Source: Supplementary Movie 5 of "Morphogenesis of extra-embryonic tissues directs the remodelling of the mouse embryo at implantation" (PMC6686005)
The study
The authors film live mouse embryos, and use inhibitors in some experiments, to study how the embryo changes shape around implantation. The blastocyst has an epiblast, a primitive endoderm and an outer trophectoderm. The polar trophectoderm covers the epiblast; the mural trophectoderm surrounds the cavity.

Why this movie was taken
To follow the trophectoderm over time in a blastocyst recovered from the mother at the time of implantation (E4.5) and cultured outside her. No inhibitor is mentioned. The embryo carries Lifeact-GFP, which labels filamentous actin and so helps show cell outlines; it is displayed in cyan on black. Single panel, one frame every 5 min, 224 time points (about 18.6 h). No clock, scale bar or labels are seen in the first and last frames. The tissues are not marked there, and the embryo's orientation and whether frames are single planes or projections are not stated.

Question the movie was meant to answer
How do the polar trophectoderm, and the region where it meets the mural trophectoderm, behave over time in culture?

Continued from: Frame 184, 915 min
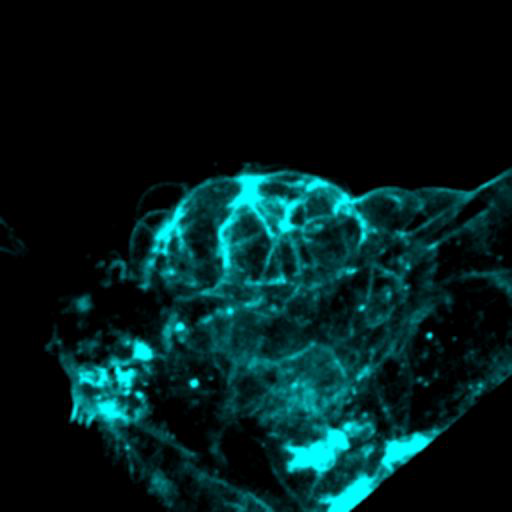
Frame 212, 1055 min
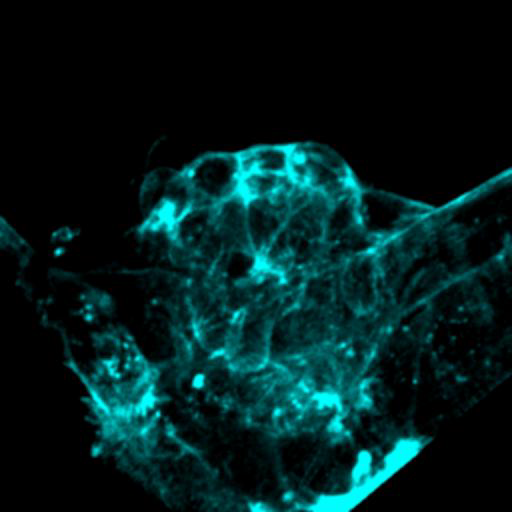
The dome loses its crest-centred arrangement, so the possible apical constriction noted at 915 min does not progress to visible infolding. Its crest focus holds until about 960 min, then breaks up by 985 min as rounder outlines bulge the surface. From 1025–1030 min, wedge-shaped cells instead meet at an actin focus near the base, while several compact, thick-bordered cells cap them by 1055 min. Those layers could be a thickened, more cellular polar trophectoderm over an epiblast rosette, but lineage is unmarked, no division is seen and depth may have changed.

The dome's outline changes strongly: from about 920 to 1040 min its rise above the arm-side notch roughly doubles, and its flanks steepen. Beneath it, the actin line sharpens at 940–1010 min and runs straight on past both flanks, toward the arm and, as a fine strand, away from it; the basal focus forms on this line. It lies at the presumed polar–mural boundary, so it could be a shared contractile cable there, or a stress fibre in mural cells. On the arm side, the membrane lobes flatten into a taut strand over a dark gap, consistent with renewed pull.

Opposite the arm, a spiky lamella spreads beyond an inward-curving cable at 960–1010 min; the cable is largely lost by 1055 min as the fan's edge straightens, so this side regains a foothold after retracting.

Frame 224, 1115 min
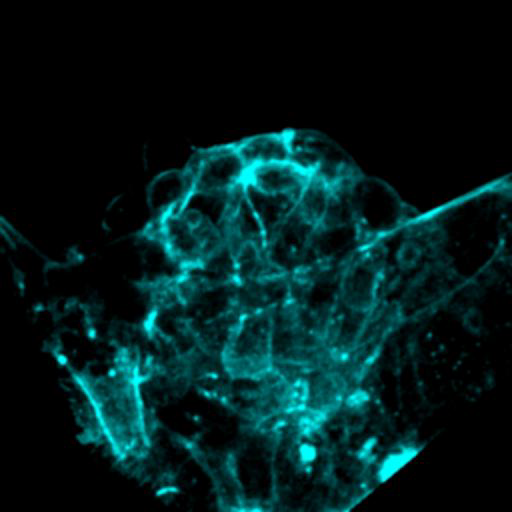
The polar end finishes as a tall, outwardly curved mound with a thick cap of several small, rounded cells, and no visible infolding. It rises still further above the arm-side notch, so polar tissue is gaining height outward. Its basal rosette dissolves by 1075–1085 min as a round outline beside it takes over from the actin focus. F-actin instead forms an arch beneath the cap by 1115 min, with long junctions running toward the base. If the cap is polar trophectoderm, this arch lies on its inner side and does not support constriction of the outer, apical surface. In other cultured Lifeact embryos, polar expansion is followed by actin gathering inside the trophoblast [PMC10157138], a possible parallel; turning or depth could also contribute.

At the presumed polar–mural boundary, the taut strand gives way from 1075 min to a rounded, thin-walled lobe, suggesting that the pull eases, although the straight arm cable persists.

Opposite the arm, the mural fan narrows into a column flanked by two straight actin cables, probably under load, while short spikes outside resemble retraction fibres. Its connecting sheet frays after 1075 min and a gap opens. A four-sided outline beneath the dome stays intact while nearby ruffles turn over, so mural remodelling remains local.

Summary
The polar end of the embryo slowly thickens while the mural trophoblast pulls on it from changing directions. At first the surface over the dome is so thin that one crest cell shows only as a flat, lens-shaped bulge (50–165 min). From about 300 min surface cells open into a distinct row, and the crest cell is about twice as deep by 420–510 min. The dome deepens by roughly 45% from crest to base between 225 and 435 min, through both this row and the inner cells beneath it. By 1055–1115 min several small cells form a thick cap.

Mural traction swings back and forth. From 55 min an arm pulls one flank into a taut, concave edge, and a sheet cell below the dome divides by about 150 min. The arm retracts at 325 min, the opposite edge spreads to 375 min and loses its hold by 470–505 min, and arm-side fibres dominate at 690–775 min. Mural actin ruffles flare and disperse throughout, sometimes as rings lost within about 10 minutes.

The dome's outline follows. Its rise above the arm-side flank falls to about a quarter of its 80 min value by 640–840 min, then recovers to about three quarters by 1115 min. Inner cells regroup repeatedly, including a rosette at 435 min.

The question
The movie supports polar trophectoderm expansion: a thin, flat surface layer becomes a row of block-shaped cells, then a multicellular cap. This matches the squamous-to-thick change described once the polar–mural boundary is set [PMC7816124]. It is not a simple steady rise: the broad crest cell narrows out of view between 845 and 915 min as a crest actin focus forms. That focus, the best candidate for apical constriction, is lost by 985 min, and no infolding follows.

The presumed boundary is stretched and eased in turn. Its arm-side flank goes from rounded at 0 min to long, concave strands at 285 and 435 min; a thin-walled cell bulges there from about 500 to 915 min. A straight actin line runs beneath the dome from about 845 min and could be a boundary cable, or mural stress fibres.

Without lineage markers or known depth, layers and boundary are inferred, and turning could mimic part of the thickening. Mural pulling explains the stretch as well as polar contraction would. In other cultured embryos with mural tissue left on, polar cells stayed stretched and did not invaginate until that tension was released [PMC8826647], so absence of infolding here cannot exclude it in utero.

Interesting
1. Polar thickening becomes clear as the arm lets go (about 300–440 min). Eased mural pull might let polar cells grow taller, or thickening may be an independent programme. The thickening is fairly certain, the link only a timing match. Laser cuts at the arm, with CDX2 imaging and z-stacks, would test it.

2. A cell in the stretched sheet divides along the line of pull (95–150 min). Recently displaced polar cells might supply the mural sheet, and division might relieve tension. The division is fairly certain; its origin and any tension role are guesses. CDX2 imaging with photoconversion of polar cells, and laser cuts before and after mitosis, would test this.

3. Wedge-shaped cells beneath the polar row gather into a rosette by 435 min, then lose it by 505 min. If epiblast, it may be an unstable step towards polarity, perhaps disturbed by mural pulling. The arrangement is visible, but its identity and true loss are uncertain. OCT4, laminin and podocalyxin staining, with full z-stacks in embryos cultured without attachment, would help.

